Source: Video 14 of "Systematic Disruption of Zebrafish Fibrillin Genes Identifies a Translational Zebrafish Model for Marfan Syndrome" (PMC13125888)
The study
The authors disrupt the three zebrafish fibrillin genes (fbn1, fbn2, fbn3), which encode extracellular matrix proteins, with CRISPR/Cas9 and examine the heart and vessels in embryos, larvae and adults.

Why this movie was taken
It is part of a test of whether immune cells depend on fbn3. It shows the tail region of a living 2 days postfertilization Tg(mpx:GFP) embryo injected with Cas9 protein and fbn3 guide RNA (an F0 crispant, so edited directly and possibly mosaic). Green marks neutrophils; no other structure is labelled. Single panel, tip of the tail to the right. A z-stack was taken every 30 s for 2 h. No clock or scale bar is visible in the two frames seen. Non-injected control embryos were filmed in separate movies.

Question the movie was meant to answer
How many neutrophils are in the tail of an fbn3 crispant, where are they, and how do they behave over 2 h?

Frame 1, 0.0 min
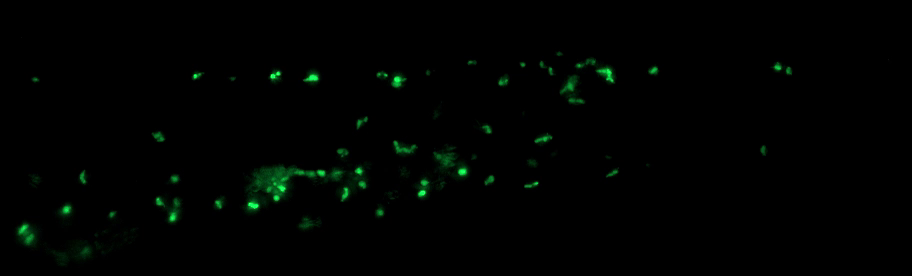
Neutrophils are already numerous and widely spread in this fbn3 crispant's tail: about 65-70 mpx:GFP-positive bodies can be separated, though lobed or overlapping cells make that approximate. In zebrafish generally, neutrophils come first from rostral primitive progenitors and then from erythromyeloid progenitors of the caudal hematopoietic tissue, and most cells born in that niche stay there (PMC10427629). Fibrillins build extracellular microfibrils and help control TGF-β availability, so losing fbn3 could alter the niche, the vessels or the matrix that neutrophils crawl through. The movie tests whether neutrophil number, placement and motility persist in an embryo that may be only mosaically edited.

The cells cluster most densely in a lower band, probably the hematopoietic niche. About a third instead line the opposite, presumably dorsal, margin, and only about three lie near the tail tip. Some are compact and round, as resting or newly rounded neutrophils can be; others are elongated, and one is bent with extended ends, suggesting crawling. A short row of beads runs tailward from the densest cluster: several cells in file, or one moving cell caught at successive depths. The dim, streaky patches may be weakly expressing, deep or out-of-focus cells. Neutrophils have therefore formed and dispersed, but one frame shows neither movement nor whether this number is normal.

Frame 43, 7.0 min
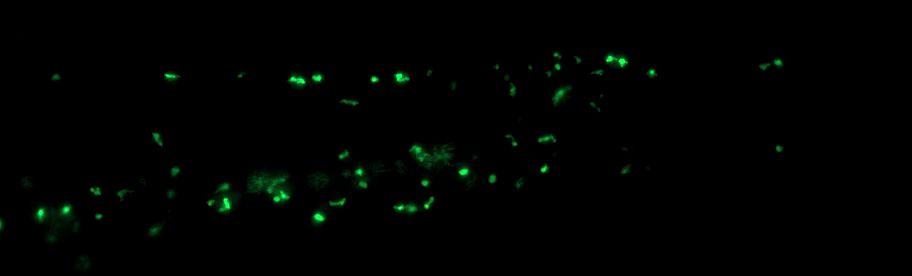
Many neutrophils in this crispant are actively crawling, each on its own course, so fbn3 editing, however complete it is here, has not abolished motility. Beside the densest niche cluster, a bright neutrophil first shifts toward its neighbours, then extends a process trunkward by about 4.7 min, and its body follows by 7 min. That sequence fits actin-driven protrusion and then rear retraction. Along the presumed dorsal margin, one cell moves trunkward while another stretches toward the tail tip; with no shared heading, this looks like patrolling rather than recruitment to a wound. Several round cells hardly move, perhaps because they are retained in the niche or between bouts of crawling.

Some neutrophils travel far faster than any crawl. The row of beads beside the cluster is gone by 0.5 min, when a second row, about seven cell diameters long, lies farther tailward in the niche; by 1 min that too has gone. Such rows are probably one blood-borne neutrophil caught at successive depths as it passes along a vessel. One streaky patch below the cluster becomes a compact, bright cell, which favours a blurred neutrophil over weak mpx expression, at least there.

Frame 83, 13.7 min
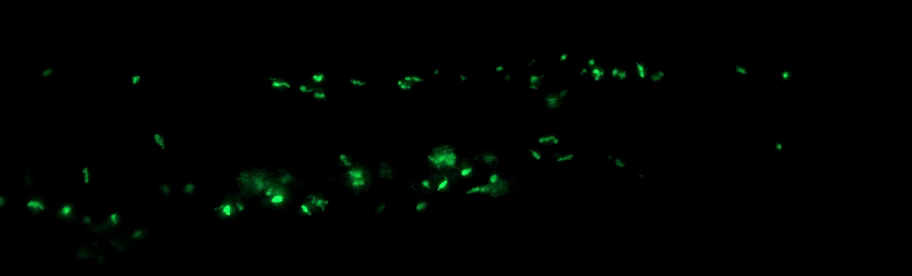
Neutrophils in this crispant are meeting and parting rather than gathering at one point. Near the ventral edge of the niche, two neutrophils converge and look like one bright body by about 9 min, then stretch apart. By 12.5 min one has crawled dorsally into the niche while a rounder one stays behind. A similar meeting and dispersal occurs along the presumed dorsal margin, where another neutrophil crawls steadily trunkward. These may be brief contacts or simply crossing paths at different depths; nothing swarms, so a strong local attractant is unlikely here.

In the niche, a neutrophil with a crisp edge draws tailward into a streaky patch, which becomes more compact, favouring blur of a deep or covered cell. Tailward of the patch, a comet-like shape with a sharp trunkward point and a streaky tailward end appears only at 13.7 min. It was absent 30 s before, so it is more likely a neutrophil passing quickly, perhaps in a vessel, than a crawling cell with a process. An elongated neutrophil farther tailward barely moves, so the first note's link between elongation and crawling does not always hold.

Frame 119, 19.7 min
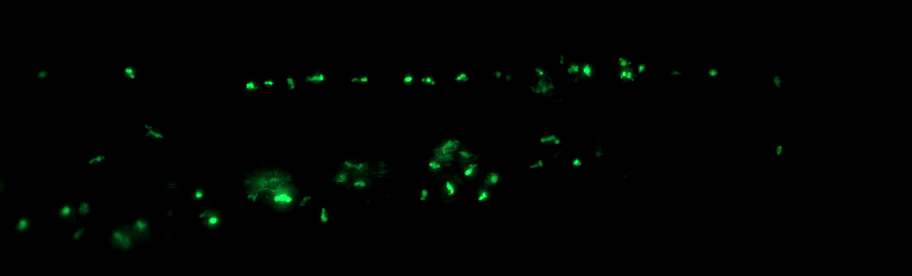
Neutrophils are still crawling on separate courses, and one local meeting has formed in the niche. Beside the large diffuse patch, a neutrophil pauses until about 15.7 min, then moves abruptly trunkward with a tail trailing behind. It slows beside a nearly stationary bright neighbour and touches or overlaps it by 19.7 min. This stop-and-go pattern fits bouts of actin-driven crawling. Contact signalling is possible, but no wider swarm forms.

Along the presumed dorsal margin, a clump spreads into a single file as its leader crawls trunkward, while a neutrophil farther back moves tailward. The narrow line suggests a tissue boundary that guides their path without setting direction. Nearer the tail tip, an elongated cell rounds up while its neighbour stays stretched and almost still, so shape changes independently of its neighbours.

In the tailward niche, three distinct bodies stand in a dorsoventral row by about 14 min, and the streaky patch beside them resolves into several crisp cells by 19 min, as neutrophils rising into focus would.

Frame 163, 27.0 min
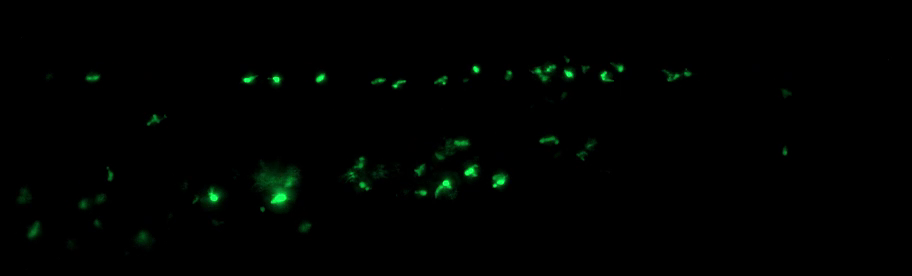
Neutrophils in the tailward part of the niche draw together into small groups, while the wider population keeps crawling on separate courses. One neutrophil moves ventrally and meets a nearly stationary, brighter one; a narrow strand links them until about 24.5 min, and by 27 min they look like one compact body. Farther tailward, two more converge as a third crawls trunkward to join them. Short-range chemokine or contact cues could draw them in, but crowding or overlap at different depths could look the same, and added signal would also explain the brightness. With no wider influx, this is not a swarm.

At about 23.5 min a line of extra bodies lies along the dorsal side of the niche and is absent 30 s earlier and later. This is probably a blood-borne neutrophil caught at several depths, not new crawling cells.

Contacts elsewhere are brief: two dorsal-margin neutrophils touch at about 24.5 min and part by 27 min. Below the paired niche cells, another extends a dorsal process before its bright body shifts that way, fitting protrusion-led crawling. A crisp, elongated neutrophil separates from the niche's streaky patch, which shrinks, again favouring blurred cells; the large trunkward patch persists.

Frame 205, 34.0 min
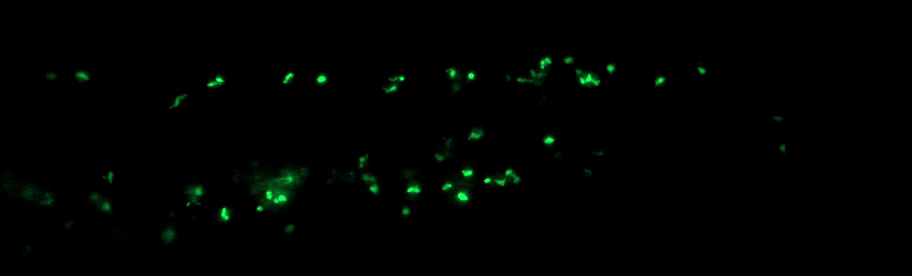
Neutrophils that had been packed together now come apart, so these groupings in the niche are temporary. The bright body beneath the large patch becomes lobed by 28.2 min and resolves into three round bodies by 30.5 min. They stay rounded and close for about two minutes, then change shape again by 34 min. These are probably separate neutrophils loosening their contact. Apoptotic fragmentation is less likely given that renewed shape change, though not excluded. Their trunkward neighbour stretches, then rounds and moves ventrally. Farther tailward, the pair that had merged into one compact body also separates by 31.7 min, favouring brief contact or overlap over lasting adhesion.

Along the dorsal margin, one neutrophil speeds up trunkward while the next drifts tailward and a third stays round and still, so there is still no common attractant. The long-stationary elongated cell rounds up in place by 34 min, showing that shape can change without travel. A brighter streak sharpens within the large patch, suggesting at least one blurred neutrophil there.

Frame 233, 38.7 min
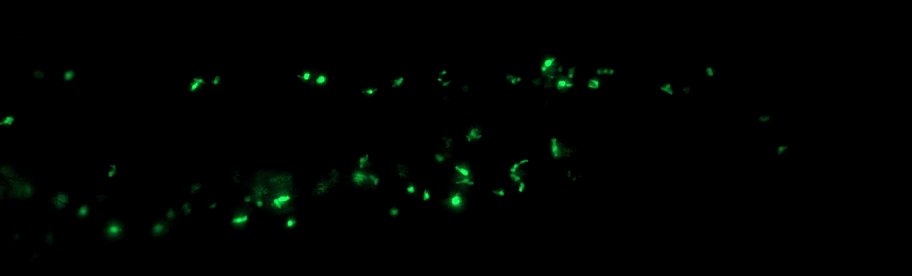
Neutrophils repeatedly stretch, polarize and round up, so this crispant's cells can still remodel their shape as they crawl. The clearest case is a compact neutrophil between the niche and the dorsal margin: it puts out lobes in several directions by 36.3 min, then lengthens along the dorsoventral axis by 37.8 min. Competing actin protrusions probably resolve into one dominant axis, though it has hardly travelled yet. Ventral to it, a tight group opens into a curved chain with a thin dorsal process, and one body parts from its lower end at 38.7 min, again a transient contact.

Along the dorsal margin, a stretched neutrophil crawls up to the margin and bunches up beside a neighbour, while another moves tailward to a nearly stationary one. Close approach remains local, with no general influx.

Beneath the large patch, the three round bodies now look like one elongated body, so my earlier reading of separate cells is less secure; they may have been lobes of one neutrophil.

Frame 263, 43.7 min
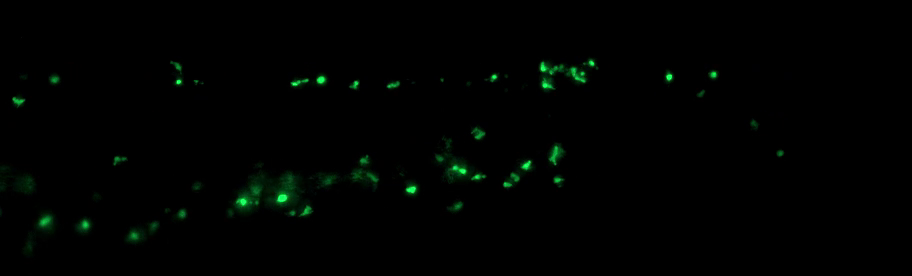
Neutrophils at the tailward end of the niche go through a full crawling step, and the curved group turns out to be several cells re-sorting. The uppermost neutrophil stretches dorsally and tailward by 39.5 min, gathers its body at the front with a hooked tail at 40.3 min, then shortens. This fits protrusion, forward flow and rear retraction. The lowest one rounds up and then crawls to the nearly stationary middle cell by 42 min, while another fades from view, probably moving in depth.

Nearby, two neutrophils converge and look like one brighter body by 42.8 min, so overlap may account for the added signal. Another bright body loses about half its peak signal between 39 and 40 min, then stays at that level while its neighbours stay bright, favouring a change in depth or overlap over bleaching. The body beneath the large patch rounds into one compact form, which would fit a single lobed neutrophil.

Along the dorsal margin, the tailward cluster spreads out and one cell stretches trunkward from a still neighbour; contacts remain local.

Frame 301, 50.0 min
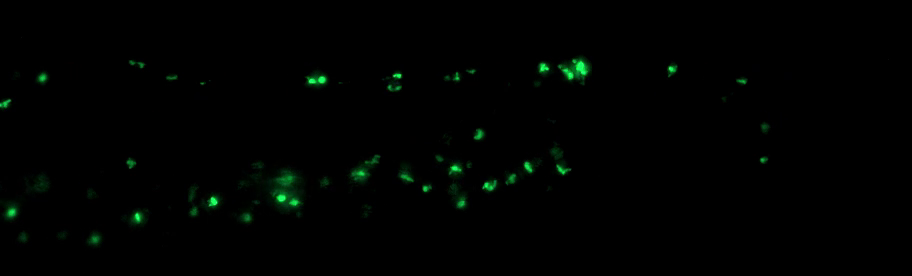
Neutrophils beside the large patch alternate between crawling and regrouping. The bright one on its trunkward side crawls steadily away. It shows a small beaded process ahead at 46.8 min, has lengthened with a trailing rear by 47.8 min, and is compact again by 49 min. This is another protrusion-led step ending in rear retraction. Below the patch, diffuse signal gathers into one rounded body, probably a neutrophil coming into focus.

Along the dorsal margin, the scattered tailward cluster packs tightly by 49 min, while one cell stays apart on its trunkward side. Farther trunkward, a neutrophil creeps tailward to a motionless round neighbour. Local attraction or adhesion could explain both, but another cell nearer the tail tip crawls tailward away from the cluster, so there is still no broad recruitment.

In the niche, a bright body resolves into two that move apart by 50 min, again favouring transient contact or overlap.

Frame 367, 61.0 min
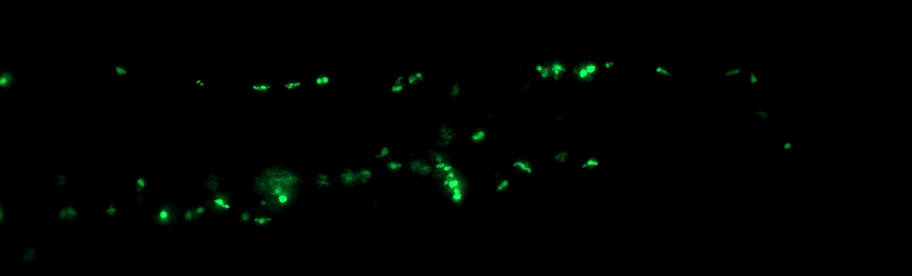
Neutrophils at the tailward end of the niche now converge on one site, the clearest inward movement so far. A nearly stationary, brightening neutrophil becomes the focus. One neighbour slowly closes in from its trunkward side while at least two others approach from its tailward side. They crowd together by about 57-59 min, then form a dorsoventral chain with the cells above by 61 min. Approach from opposite sides favours a short-range chemokine or contact cue over chance crossing, and could be the start of a small swarm. However, no wound or dying cell is visible, and two neutrophils just tailward do not join, one even crawling away. The chain might also follow a vessel or matrix boundary.

Elsewhere neutrophils disperse: a bright dorsal-margin group releases two cells that crawl trunkward in file, leaving rounded bodies behind. Beneath the large patch, one body separates and moves ventrally, so at least two neutrophils were probably there.

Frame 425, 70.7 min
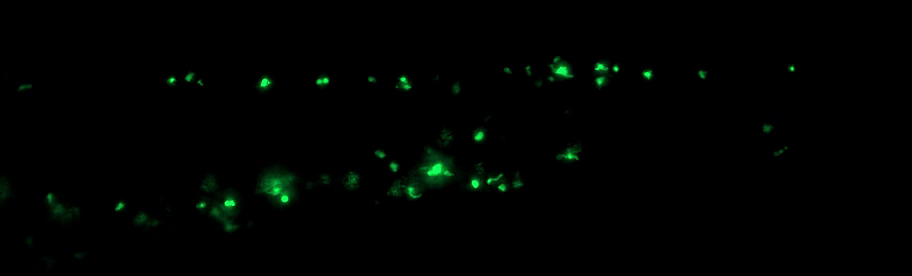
A neutrophil sweeps through the niche axis and into the chain, the clearest sign so far of blood-borne transport in this crispant. At about 61.5 min a tube-like streak with bright bars at its tailward end runs from near the large patch to the chain, more than ten cell diameters. By 62 min it has been replaced by a bright mass within the chain and a glow tailward of it; a second streak lies just tailward at 65.5 min. Each lasts less than a minute, far faster than crawling, so these are probably cells carried in a vessel and recorded at successive depths. The streak's meeting with the chain supports the idea that a vessel helps shape it.

The chain then loosens, so the convergence at 61 min did not grow into a swarm. The lowest neutrophil breaks off tailward by about 64-66 min, rounds up and nearly stops, while another crawls ventrally and trunkward, ending with a curved process. The cells left behind draw into a compact, bright core by 69-70.7 min, through local adhesion, a short-lived cue or stacking in depth.

Just tailward, two neutrophils meet by about 66 min without joining the core. Along the dorsal margin, two meet beside a motionless round pair, while the tailward cluster scatters and partly regathers.

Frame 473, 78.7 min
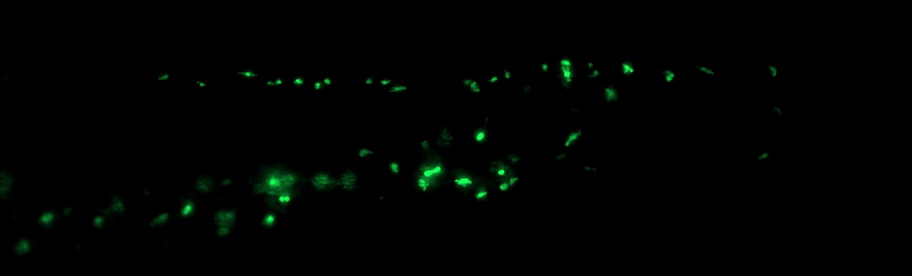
A round neutrophil beneath the large patch probably divides, the first likely division in this crispant. It holds still as a smooth sphere to about 75 min, lengthens by 76 min, pinches into a dumbbell and is two equal, smaller spheres by 77 min, which remain side by side. Each is a little over 0.8 of the first sphere's width, close to what halving its volume would give, although the cells are too bright for exact sizing. Mitotic rounding followed by cytokinesis fits this better than a meeting, since no second cell arrives. Two stacked cells sliding apart remain possible without a nuclear marker. Other live imaging has recorded lyz:GFP-positive neutrophils dividing in the caudal hematopoietic tissue, about two per uninfected larva (PMC5105072), so this could be local production; some earlier separations may also have been divisions.

Its bright trunkward neighbour crawls tailward and ventrally, trailing a thin rear at 73.3 min, then rounds and slows. At the tailward niche, the core loosens and elongates while a row of neutrophils beside it regroups into smaller contacts, again without swarming. Along the dorsal margin, a bright body resolves into two that separate, one approaching the round pair.

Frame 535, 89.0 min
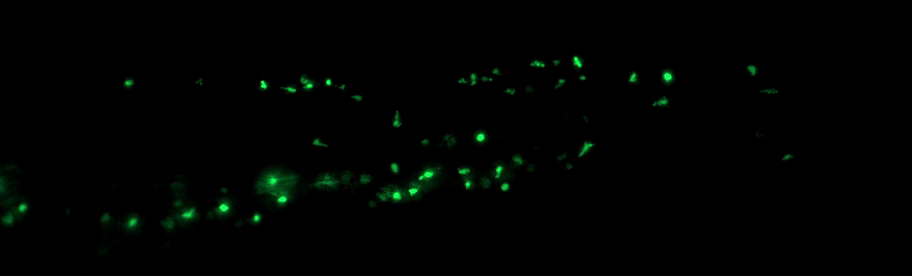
Neutrophils now pass between the dorsal margin and the niche, so in this crispant neither site confines them. One leaves the margin by about 84 min and crawls ventrally, leading with a broad front and trailing a thin dorsal rear by 89 min. Another crawls trunkward and dorsally from the niche's upper edge. These opposing routes again argue against a shared attractant and show that the tissue between remains passable. At 85.5 min alone, faint jagged streaks fill much of the niche axis, again probably neutrophils swept along a vessel.

At the tailward niche, a neutrophil approaches the core, branches beside it at 82.2 min, stretches along its ventral side and leaves trunkward by 89 min. The core barely moves, so contact is probably transient and does not capture the passing cell.

Beneath the large patch, the paired spheres persist to 83.8 min, then draw into one slightly elongated body by about 85 min. Two daughters pressed together or stacked in depth could look like this, as could one cell relaxing from a lobed shape, so the division is neither confirmed nor ruled out. The bright round cell above the core also becomes more spherical, but does not split.

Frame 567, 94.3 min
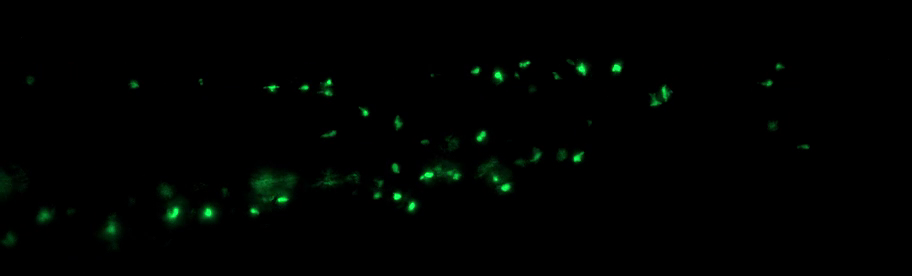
Neutrophils trunkward of the large patch crawl in short steps and regroup in pairs, so motility persists in this crispant past 90 min. One stretches into a long, thin tailward rear by 91.7 min, pulls it in and joins a dimmer trunkward neighbour as one bright body by 93.5 min. The next bright cell repeatedly lengthens, creeps trunkward and ends round. This fits protrusion followed by rear retraction, and contact with overlap probably explains the pair's added brightness.

The spherical neutrophil above the tailward core becomes two-lobed from 92.5 min and remains so at 94.3 min. It may be dividing, but renewed shape change is equally possible.

A second neutrophil now leaves the dorsal margin ventrally, supporting free passage there, while the cell that had been heading dorsally from the niche hooks and turns tailward. Nearer the tail tip, a rounded margin cell elongates and moves ventrally to meet a neighbour, with no wider influx. The large patch loses its bright focus as new diffuse patches appear around the core, favouring neutrophils moving in depth.

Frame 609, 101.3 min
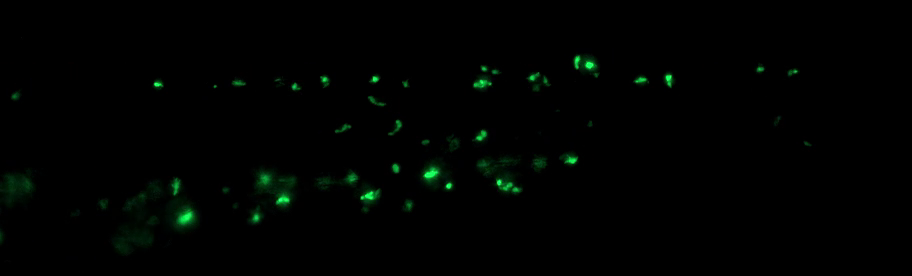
Trunkward of the large patch, a neutrophil resolves competing protrusions into one direction of travel. By 95.5 min it has two dorsal horns; by 99 min it is a narrow dorsoventral body, and it then crawls dorsally with a tapered ventral rear. Actin at one front probably outcompetes the other. Its tailward neighbour blurs, shifts trunkward and brightens again near the vacated site, probably partly by changing depth.

Beneath the patch, the body left by the probable division shows two spheres again at 95-96.5 min. A bright irregular cell lies on its trunkward side by 97-98 min, and by 100 min one sphere remains with a smaller body beside it. Two separable cells fit daughters parting, though a passing neighbour confuses the last step. At 96 min a broad streak about ten cell diameters long fills the niche axis and is gone 30 s later, again as a blood-borne cell would be.

The second neutrophil that left the dorsal margin turns back: it nears another cell by about 97-99 min, then hooks dorsally and trunkward, so contact did not hold it. Along the margin, a clustered pair separates while the file's leader continues trunkward. The neutrophil above the core keeps two equal lobes without parting, so division, contact and shape change all stay open.

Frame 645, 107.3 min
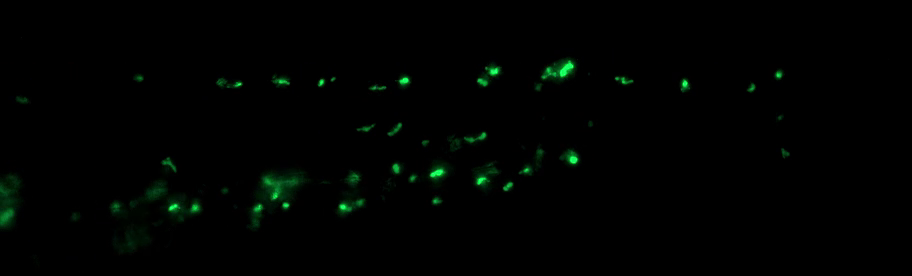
Neutrophils that had been grouped now separate in several parts of the niche, while others regroup at the dorsal margin, so contacts remain reversible. In the tailward niche cluster, one neutrophil detaches at 103.3 min and crawls dorsally, trailing a thin rear by 106.3 min. Another stretches and shifts trunkward, and a two-lobed body stays almost still between them. These opposite exits fit cells losing contact and following their own polarity rather than a shared cue. Nearby diffuse patches drift tailward, one reaching a bright cell's flank, as blurred, moving neutrophils would.

The two-lobed neutrophil above the core begins to pull apart: from about 102.5 min its trunkward lobe sends out a process, and by 106-107 min two elongated bodies are joined by a thin neck. Late separation of daughters or one cell stretching into a crawl would both fit. Trunkward of the large patch, the brightest body is two-lobed at 102.3 min, compacts by 104.3 min and parts into two dimmer bodies by 107.3 min, favouring an overlapping pair over division.

The neutrophil that turned back rejoins the dorsal margin by about 103 min, showing that exit is reversible. Farther tailward along the margin, a small group crawls into a bright neighbouring cluster, leaving a dim body behind; this remains local, not a swarm.

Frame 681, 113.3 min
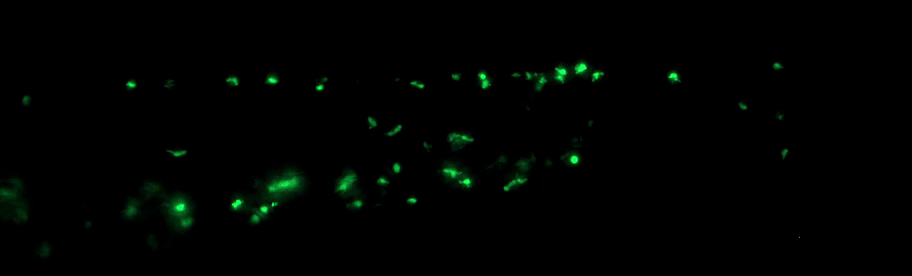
Neutrophils at the dorsal margin reverse their latest gathering, so it too was not a growing swarm. The bright group packs into one compact mass by 109.3 min while a cell on its tailward side crawls in. From 110.3 min the mass loosens, and by 113.3 min several bodies line the margin trunkward of its brightest remnant. Brief adhesion or a short-lived local cue probably holds such groups, though overlap adds to their brightness.

Between margin and niche, a neutrophil makes a U-turn: its rounded front leads trunkward with a thin tail until 110.3 min, the body folds into a hook, and it then moves tailward. Its actin front was probably rebuilt at a new site, so its polarity is not fixed.

Below the large patch, a bright neutrophil crawls trunkward, meets a dimmer one and becomes lobed. The patch itself sharpens into a streak, supporting blurred neutrophils there. The most tailward niche cell stays put as a smooth sphere, without dividing.

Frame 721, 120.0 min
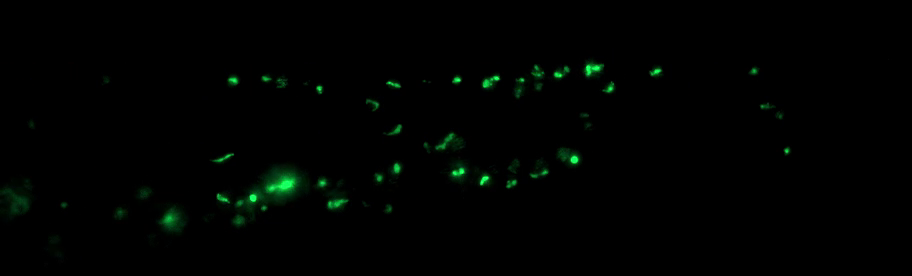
Neutrophils are still changing direction and parting at 120 min, so motility in this crispant lasts the full two hours. The cell that made the U-turn holds its new tailward course. Its front broadens into a triangle by 116.7 min and forks by 117.8 min. The body then fills the ventral prong while the dorsal remnant shrinks, leaving one thin cell by 120 min. Competing actin fronts probably resolve as cytoplasm flows into the winner; the gap between prongs may be a strand too thin to see.

Tailward in the niche, paired neutrophils separate into spaced bodies beside the unmoving sphere. The diffuse patch just tailward of the large one gives way to crisp cells, again favouring blurred neutrophils. Along the dorsal margin, one cell leaves the bright group ventrally while an isolated neutrophil crawls trunkward toward it.

Neutrophils thus remain widespread, with reversible contacts and no lasting swarm. Whether their number or speed is normal, and how fully fbn3 was disrupted, requires controls and genotyping.

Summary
Neutrophils in this fbn3 crispant's tail occupy two main territories, a ventral band that is probably the caudal hematopoietic niche and a file along the presumed dorsal margin, with some between them and near the tail tip. They crawl throughout the two hours in stop-and-go steps: a process extends, the body follows and the rear retracts (clear by 7 min, again at 40 and 47-49 min). Actin probably drives this, though only cell shape is seen. Competing protrusions resolve into one direction (95-101, 117-120 min), and one cell makes a U-turn (110-113 min). A second kind of movement is far faster: rows of beads or streaks up to ten or more cell diameters long fill the niche axis for a single 30 s stack (0.5, 23.5, 61.5, 65.5, 85.5, 96 min), probably neutrophils carried in vessels.

Neutrophils repeatedly meet and part. The strongest gathering, in the tailward niche at 57-61 min, partly dispersed by 70 min, and dorsal-margin groups loosened again by 113 min. From about 84 min, neutrophils leave the margin ventrally, and one returns by 103 min. No lasting swarm or shared heading appears, so patrolling fits better than recruitment to a wound.

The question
This movie answers partly. Roughly 50 to 70 mpx:GFP-positive bodies are visible at a time, most at the start (about 68), about 48 at 60 min and about 57 at the end; overlap, lobes, blur and depth make these estimates, so the dip is not proof of loss. About 19-24 lie along the dorsal margin, most others in the ventral niche and one to four near the tail tip. Over five-minute windows the dorsal cells move about 0.2 cell diameters per minute (median), with trunkward and tailward headings nearly balanced; niche cells are slower, and about 40% of their windows show almost no net movement. Neutrophils therefore form, disperse and migrate in this embryo.

Three companion neutrophil movies of the study were compared, though their genotypes are not labelled in the frames. Two show only one to seven dorsal cells, one of them with a similar total of 52-76; the third shows 40-52 dorsal cells among 113-150. The dorsal population here is thus large beside two of the three. In other work most niche-born neutrophils stay in the niche and only a few reach the dorsum (PMC10427629). Whether fbn3 loss causes the difference needs labelled controls, more embryos and genotyping.

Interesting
1. Contact clusters form and dissolve, most clearly at 57-70 min, and a fast streak enters the chain at 61.5-62 min. A short-lived attractant, adhesion or a vessel could gather neutrophils without triggering a swarm. I am confident that cells approach and disperse, but unsure of the cause. Tests: a vessel reporter, 3D tracks against randomized paths, calcium imaging, or blocking leukotriene B4 or Cxcr2 signalling in crispants and controls.

2. Dorsal-margin neutrophils move in file in both directions yet can leave. A vessel, fin-fold base or matrix boundary may guide their path without setting direction. The file is clear; the guiding structure is a guess. Tests: add vessel and basement-membrane markers, and compare dorsal counts and track straightness with controls.

3. A still, spherical neutrophil became two equal, smaller spheres by 77 min, which drew together at about 85 min and showed as two again at 95-96.5 min. This is the best candidate for division in the niche, with moderate confidence. A second sphere became two-lobed at 92 min and stretched into two joined bodies by 107 min, which is less certain. Neutrophil division in this tissue is known from other work (PMC5105072). Tests: a nuclear reporter, phospho-histone H3 or EdU labelling.

